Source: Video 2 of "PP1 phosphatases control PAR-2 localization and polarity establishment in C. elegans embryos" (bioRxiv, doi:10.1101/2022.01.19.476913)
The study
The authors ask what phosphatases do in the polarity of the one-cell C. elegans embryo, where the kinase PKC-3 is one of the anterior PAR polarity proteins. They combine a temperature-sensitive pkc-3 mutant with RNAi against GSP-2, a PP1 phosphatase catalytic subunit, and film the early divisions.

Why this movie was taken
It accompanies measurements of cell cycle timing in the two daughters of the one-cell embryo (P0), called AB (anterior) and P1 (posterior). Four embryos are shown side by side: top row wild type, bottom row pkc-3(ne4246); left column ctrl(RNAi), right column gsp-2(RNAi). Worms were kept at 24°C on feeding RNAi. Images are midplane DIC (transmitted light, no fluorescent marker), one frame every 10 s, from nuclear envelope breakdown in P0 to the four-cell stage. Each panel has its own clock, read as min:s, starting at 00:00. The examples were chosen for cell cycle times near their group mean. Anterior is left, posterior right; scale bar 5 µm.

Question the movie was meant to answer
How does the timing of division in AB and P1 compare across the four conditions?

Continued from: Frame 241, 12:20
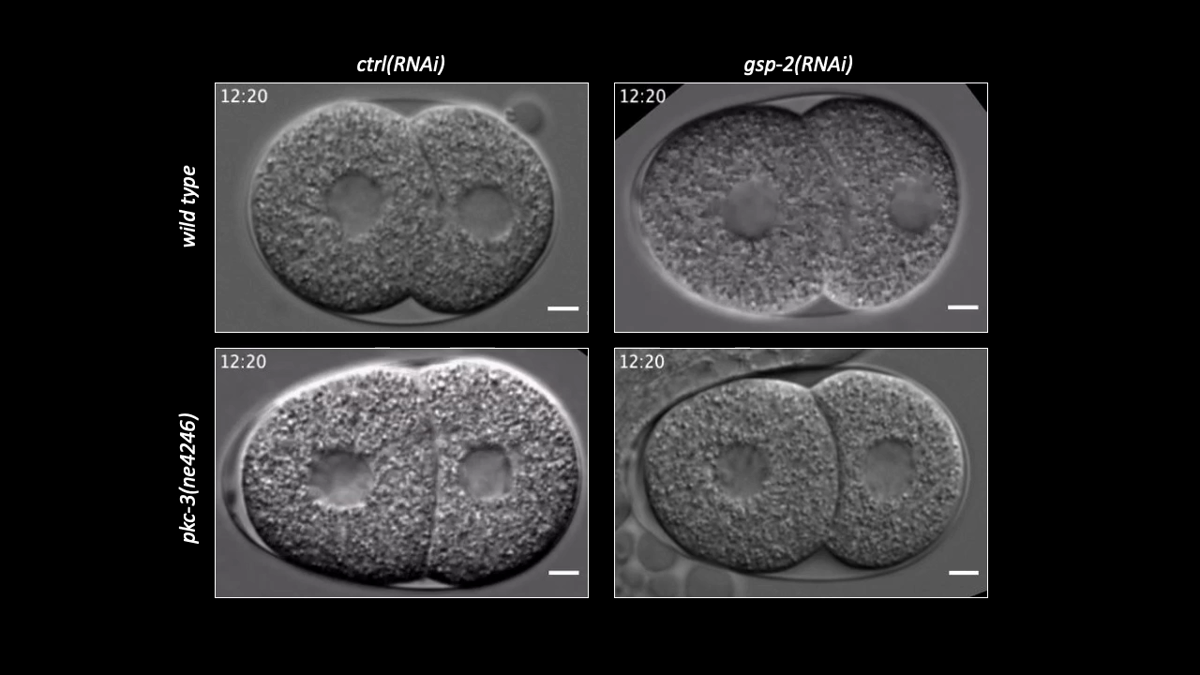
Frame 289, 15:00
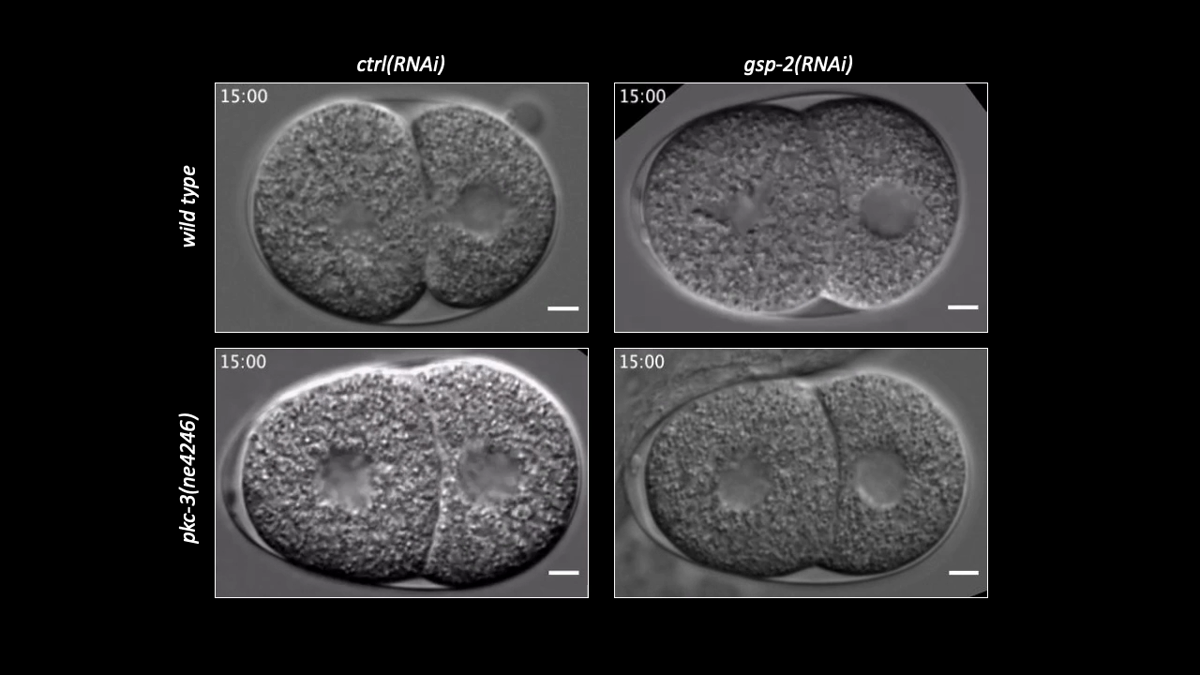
AB enters mitosis ahead of P1 in both wild-type embryos, giving the first direct evidence of asynchrony. In the control, AB's clear nuclear area contracts from about 13:40 and only a small, vague clearing remains by 15:00. In gsp-2(RNAi), AB's nucleus loses its round edge at about 13:40-14:00, then becomes an irregular clearing with radiating extensions, probably a forming spindle. P1's nucleus is still visible in both, so GSP-2 depletion has not abolished AB's lead. The control's P1 nucleus is meanwhile drawn into points along the long axis, clearly from about 13:50, probably where aligned centrosomes pull on an intact envelope. The control's AB also rounds abruptly after 14:30, plausibly through mitotic cortical tension.

In the pkc-3 control, both nuclei become ragged and mottled by 15:00, suggesting that AB and P1 are approaching envelope breakdown almost together. In the double-depleted embryo, AB's edge softens and its clear area shrinks by about a third between 14:00 and 15:00 while P1's stays crisp. That is probably an early AB lead, although its earlier focus drift leaves some doubt.

P1's nucleus in gsp-2(RNAi) now moves clearly toward cell centre, so its recentering was later, not absent.

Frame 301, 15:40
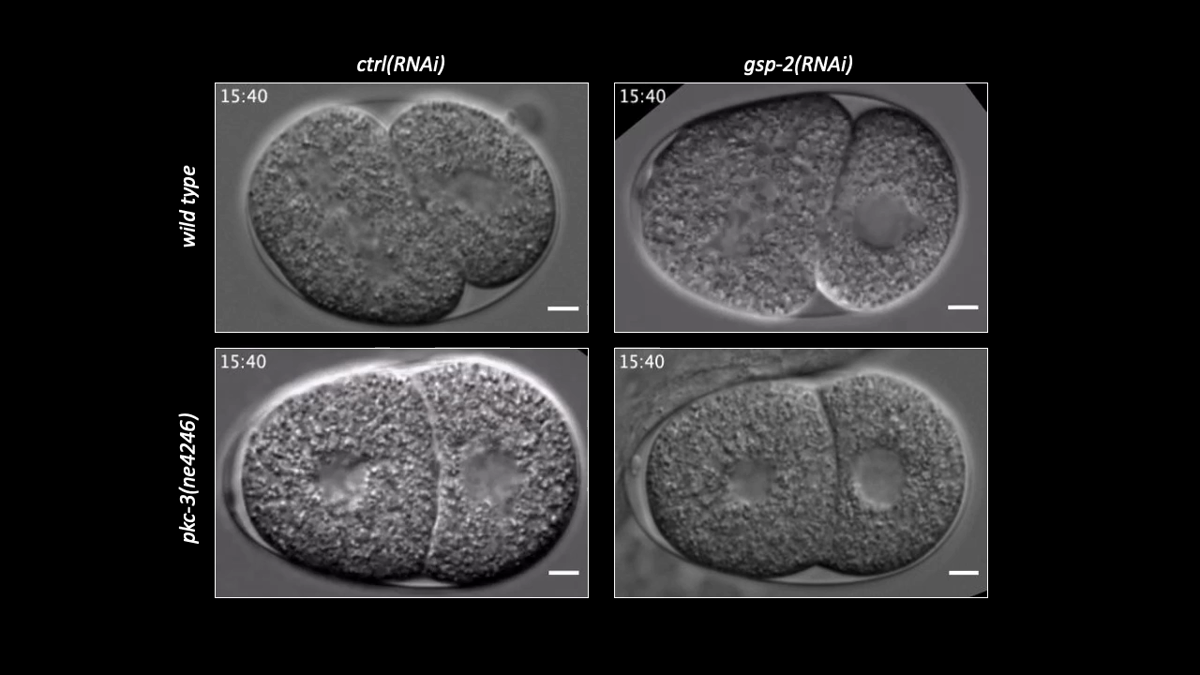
AB enters anaphase in both wild-type embryos, while P1 follows behind. In each AB, clearings, probably the spindle poles, separate across the cell, and AB lengthens obliquely, tilting its boundary with P1. One end of AB slides posteriorly, on opposite flanks in the two embryos. In other work this skew has been put down to the transverse spindle elongating inside a tight eggshell, or to counter-rotating chiral flows of AB's cortex during division (PMC7394549); DIC alone does not separate them. The posteriorly displaced daughter becomes ABp, marking dorsal.

The control's P1 nucleus, already drawn out along the long axis, loses its sharp edge and its clear area shrinks at about 15:10-15:20, consistent with envelope breakdown about a minute and a half after AB's. In gsp-2(RNAi), P1's nucleus stays largely round but becomes pointed at its anterior and posterior ends, probably where centrosomes sit, so breakdown is not yet clear.

In the pkc-3 control, both outlines stay ragged, with AB's clearing contracting faster than P1's, so AB may lead slightly. In the double-depleted embryo, AB's clearing shrinks and loses its outline while P1's stays crisp, strengthening the case for an AB lead and partial restoration of asynchrony.

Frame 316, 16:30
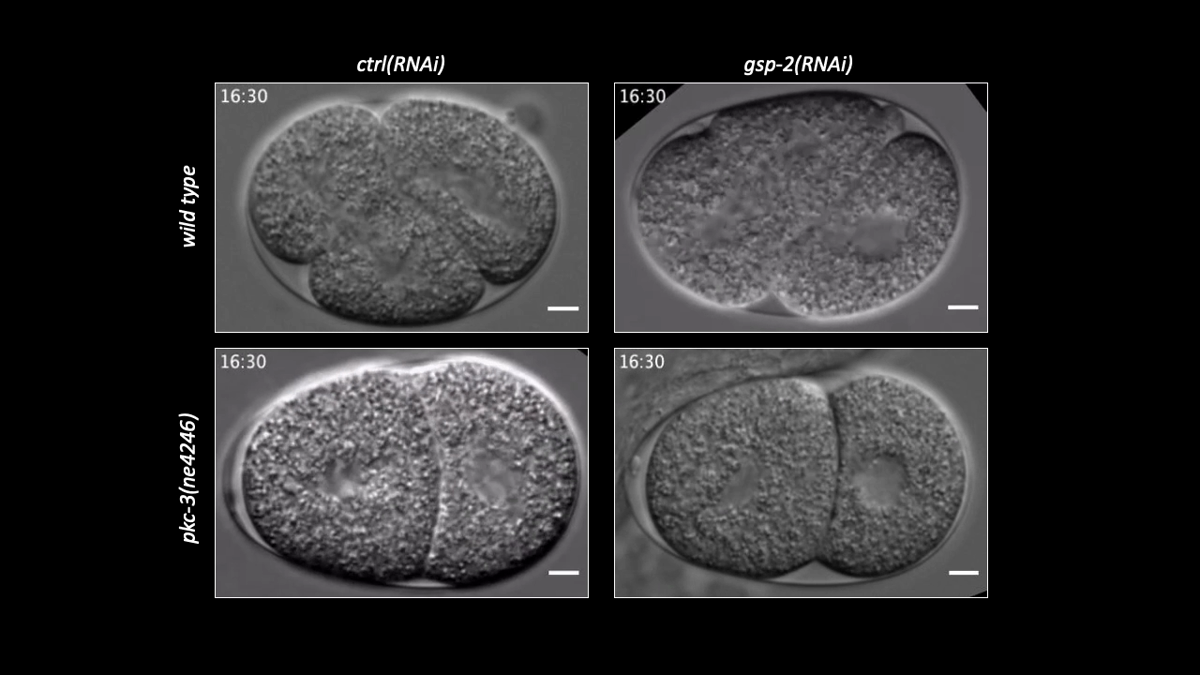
AB starts cytokinesis in both wild-type embryos while P1 is still in mitosis. In the control, a furrow opens on AB's free flank by 16:00 and deepens by 16:30, as the posteriorly displaced end (prospective ABp) slides along P1. P1's clear zone lengthens obliquely beside the tilted boundary, probably a spindle, with the crowded eggshell perhaps contributing to its skew. In gsp-2(RNAi), AB's opposite flank slides over P1 and a notch appears only by 16:20-16:30. P1's nucleus becomes more pointed, then loses its smooth outline and stretches at about 16:20-16:30, consistent with envelope breakdown. AB's lead here is roughly two and a half minutes, so GSP-2 depletion preserves asynchrony.

In the pkc-3 control, AB's clearing contracts to about a third of its size at 15:00 and becomes narrow and oblique, probably as its spindle forms, whereas P1's stays broad with a ragged edge. Both are probably past envelope breakdown, with AB somewhat further on. In the double-depleted embryo, AB's clearing narrows obliquely, probably as its spindle forms, and AB bulges into P1. P1's nucleus remains larger but softens by 16:30, which supports an AB lead over focus drift alone.

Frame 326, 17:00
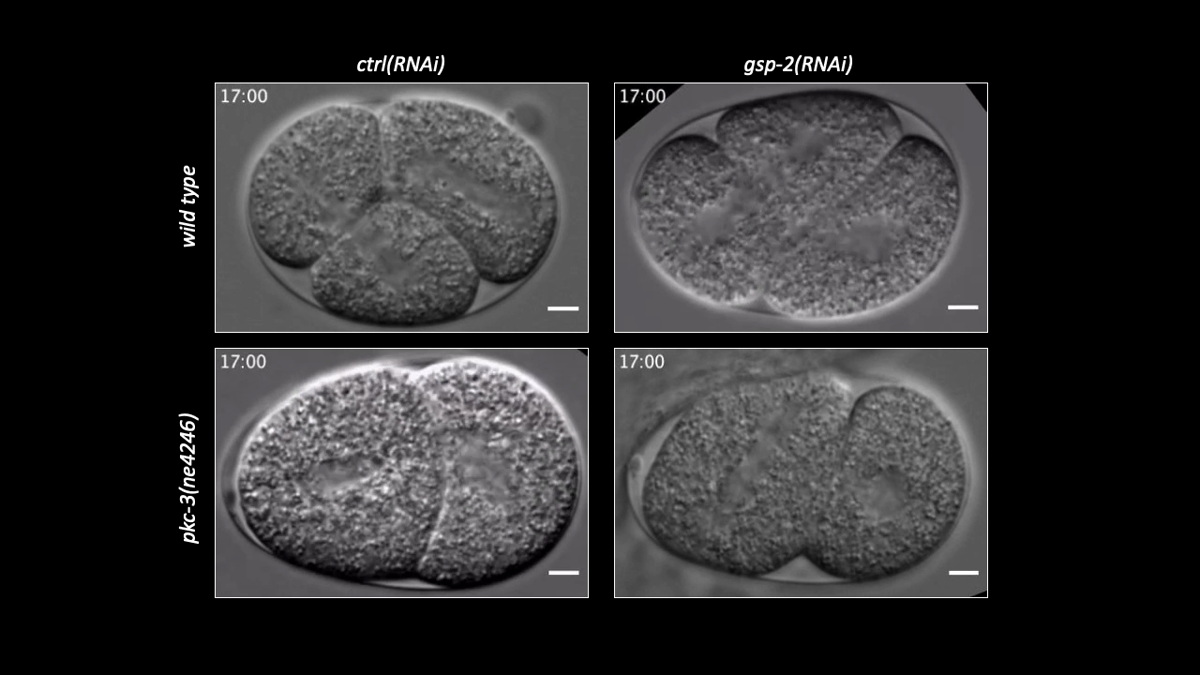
AB in the double-depleted embryo enters anaphase while P1 lags, the clearest evidence so far that its asynchrony is partly restored. AB's compact clearing stretches into a long oblique spindle between 16:40 and 17:00, and one flank of AB pushes over P1, as in wild type. P1's clearing stays broad and roughly round but loses its sharp edge, so P1 is probably near envelope breakdown. This makes focus drift an unlikely explanation for AB's lead.

In the pkc-3 control, AB's clearing lengthens along the embryo's long axis from about 16:50, while P1's becomes broader and more irregular. Both are probably forming spindles nearly together. An axial AB spindle is P1-like, as known in other anterior PAR mutants, whereas the double-depleted AB keeps a more transverse orientation.

In both wild types AB's furrow deepens, separating prospective ABa and ABp. P1's spindle elongates obliquely in the control, probably starting anaphase; in gsp-2(RNAi) P1's clearing is ragged and axial, fitting an earlier mitotic stage.

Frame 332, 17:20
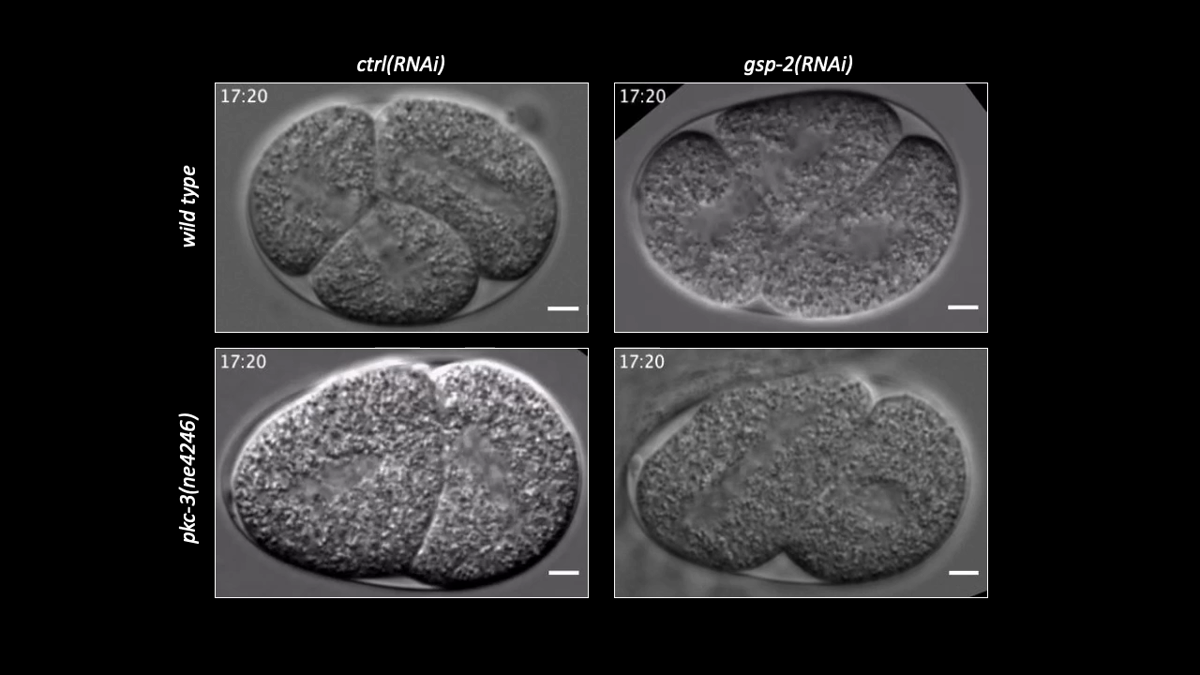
AB in the double-depleted embryo is advancing through anaphase while P1 still keeps a compact, rounded clearing, so its AB lead persists. AB's oblique spindle now spans much of the cell. The cell lengthens with it, its anterior end pressing toward the eggshell as the opposite flank slides further over P1. Spindle elongation in a confined shell probably drives both movements. P1's clearing has a soft edge but no clear spindle shape, so envelope breakdown cannot be timed exactly.

In the pkc-3 control, AB's clearing lengthens along a slightly tilted long axis, and AB's flank edges posteriorly at the notch with P1, perhaps as anaphase begins. P1's clearing stretches obliquely beside the boundary, so its spindle is probably forming or elongating too. The two daughters therefore remain close in timing.

A distinct boundary now separates prospective ABa and ABp in the wild-type control, indicating that AB's furrow has nearly or fully closed, while P1's long spindle has no furrow yet. In gsp-2(RNAi), AB's furrow cuts deeper and P1's clearing stays axial.

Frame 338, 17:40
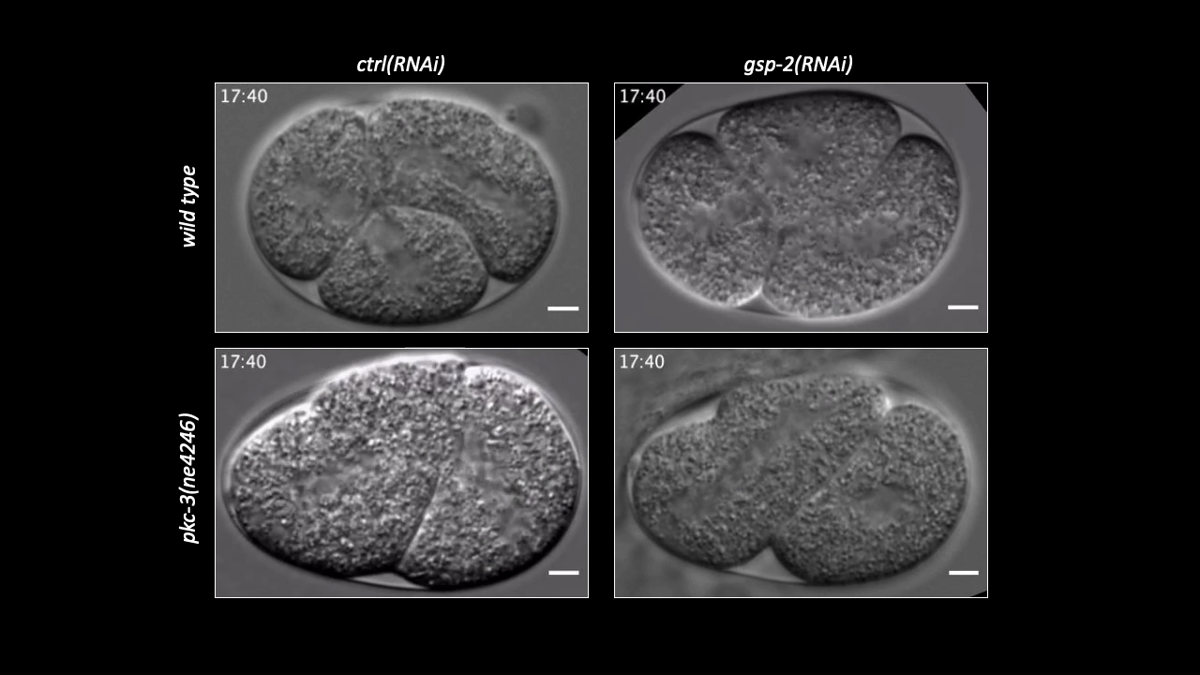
AB begins cytokinesis in both mutants at almost the same moment, so what separates them is mainly how far P1 has progressed. By 17:40 a notch indents AB's free anterior flank in each, probably the furrow. In the double-depleted embryo P1's clearing has only widened from round to oval, fitting a spindle that is just forming. In the pkc-3 control P1 already has a long clear zone crossing the cell beside the boundary, probably an elongating spindle. This suggests, from one embryo each, that GSP-2 depletion restores asynchrony mainly by a P1 lag.

The pkc-3 control's AB flank also pushes abruptly over P1, tilting their boundary. AB's division is therefore skewing much as in wild type, and the axial spindle I called P1-like is less certain.

In the wild-type control, P1 bends around ABp and its outer flank dents slightly, perhaps its first furrow. In gsp-2(RNAi), the ABa-P1 boundary sharpens while P1's clearing stays compact and axial, so P1 is probably still assembling or holding a metaphase spindle although its sister's daughters are nearly separated.

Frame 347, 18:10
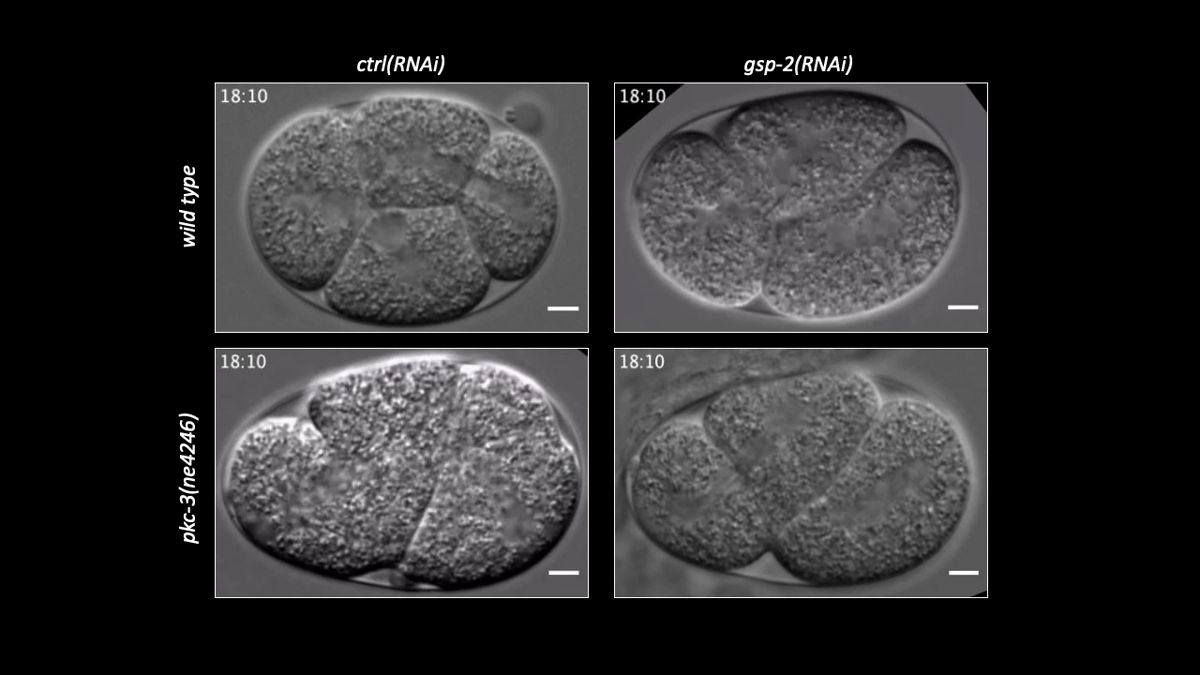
P1 in the wild-type control goes through cytokinesis, bringing this embryo to four cells. Its outer flank notches by 18:00, and by 18:10 a boundary separates anterior EMS from smaller P2. The ingression takes only about 30 s, and the size difference fits P1's known second round of PAR-dependent asymmetry. AB had begun furrowing near 16:00, so its lead over P1 at cytokinesis is roughly 1.5-2 min.

In the pkc-3 control, AB's anterior notch becomes a deep fold and a small dent appears on P1's posterior flank by 18:10. If that dent is P1's furrow, the daughters begin cytokinesis about 30 s apart, close to synchrony.

In the double-depleted embryo, AB's furrow cuts far inward between prospective ABa and ABp, while P1's clearing only stretches into an oblique spindle, perhaps in early anaphase, without a furrow. Its P1 lag is therefore holding up.

The gsp-2(RNAi) wild type's P1 also keeps a broad axial clear zone and has not furrowed.

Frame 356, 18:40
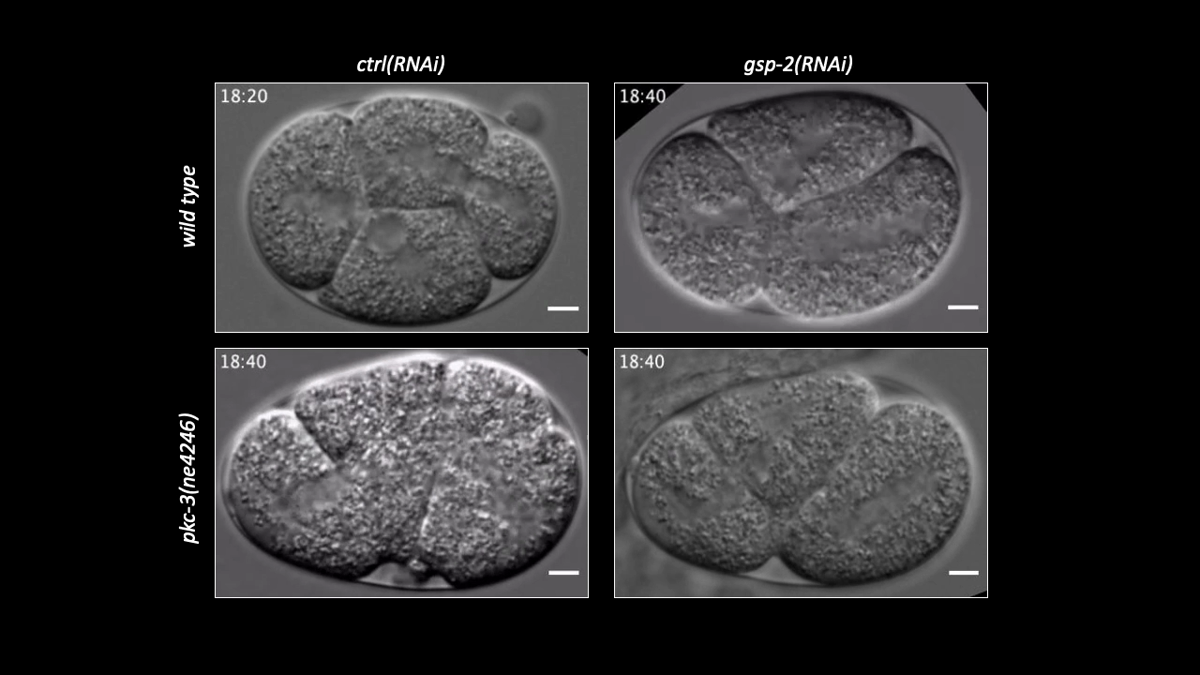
P1 in the pkc-3 control is now in cytokinesis. The dent on its posterior flank deepens into an inward crease by 18:30 and is still notched at 18:40, supporting its reading as a furrow. AB's fold had begun only about 30 s earlier and is now a straight boundary partway between prospective ABa and ABp, so the daughters remain nearly synchronous.

The double-depleted embryo still shows asynchrony: AB's furrow reaches deep between its daughters, while P1's clear zone lengthens obliquely, consistent with anaphase, but no furrow appears a full minute after AB's. In the gsp-2(RNAi) wild type, P1 enters anaphase: its compact clearing lengthens abruptly along the axis between 18:10 and 18:20 and spans much of the cell by 18:40, while ABa and ABp are now sharply separated. P1 has not furrowed over two minutes after AB began, a lag at least as long as the control's.

The wild-type control's sequence is held at 18:20, so its stillness is not arrest. Its ABp already shows a rounded clearing, probably a re-forming nucleus.

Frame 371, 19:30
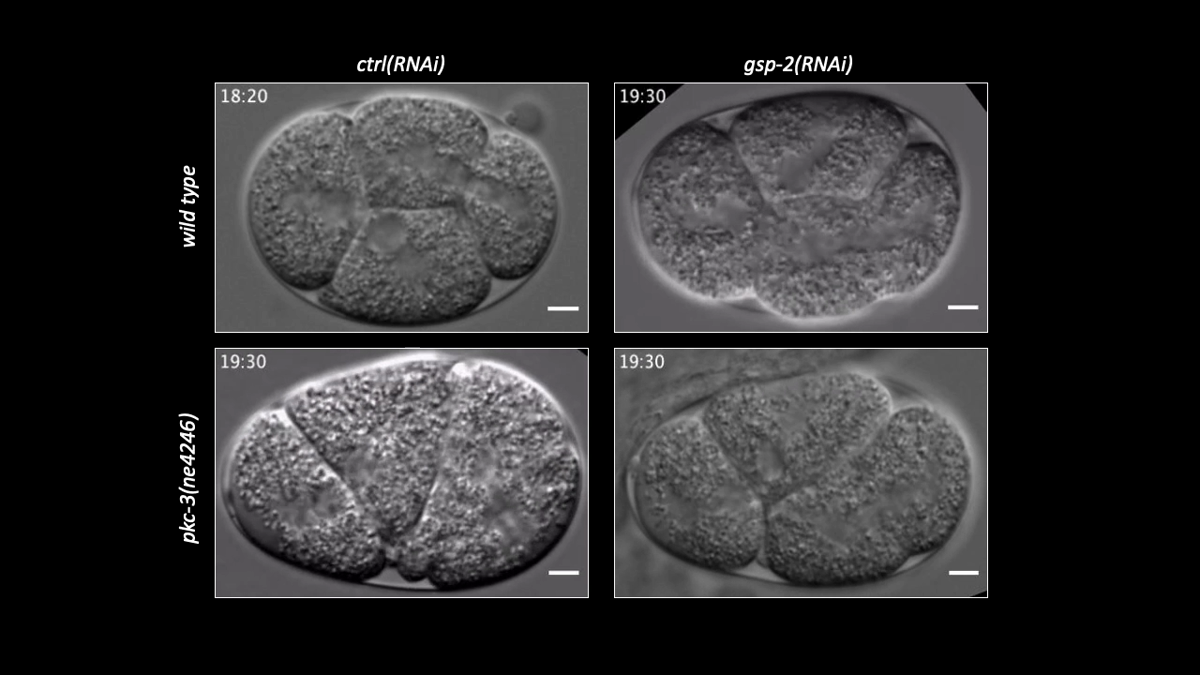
P1 now appears to start cytokinesis in both gsp-2(RNAi) embryos, giving a second readout of asynchrony. In the gsp-2(RNAi) wild type, P1's outer flank notches by 19:20-19:30 and its boundary with ABp bends sharply on the opposite side. These indentations flank the long axial spindle, as expected for a furrow separating EMS from P2. AB began furrowing near 16:20-16:30, so the lag is about 3 min, longer than the control's roughly 2 min.

In the double-depleted embryo, ABa and ABp are fully outlined and ABp shows a small, clear nucleus, while P1 only dents its posterior flank by about 19:30. That puts P1 almost 2 min behind AB, close to wild-type control and well above the roughly 30 s in the pkc-3 control, although from single embryos.

The pkc-3 control's AB furrow advances to near closure, and ABp's narrow tip, squeezed between ABa and P1, puts out small rounded blebs into the gap beneath the eggshell, probably as contraction raises pressure there. P1's crease persists without visibly cutting across, so its furrow is slow, out of focus, or less certain than I said.

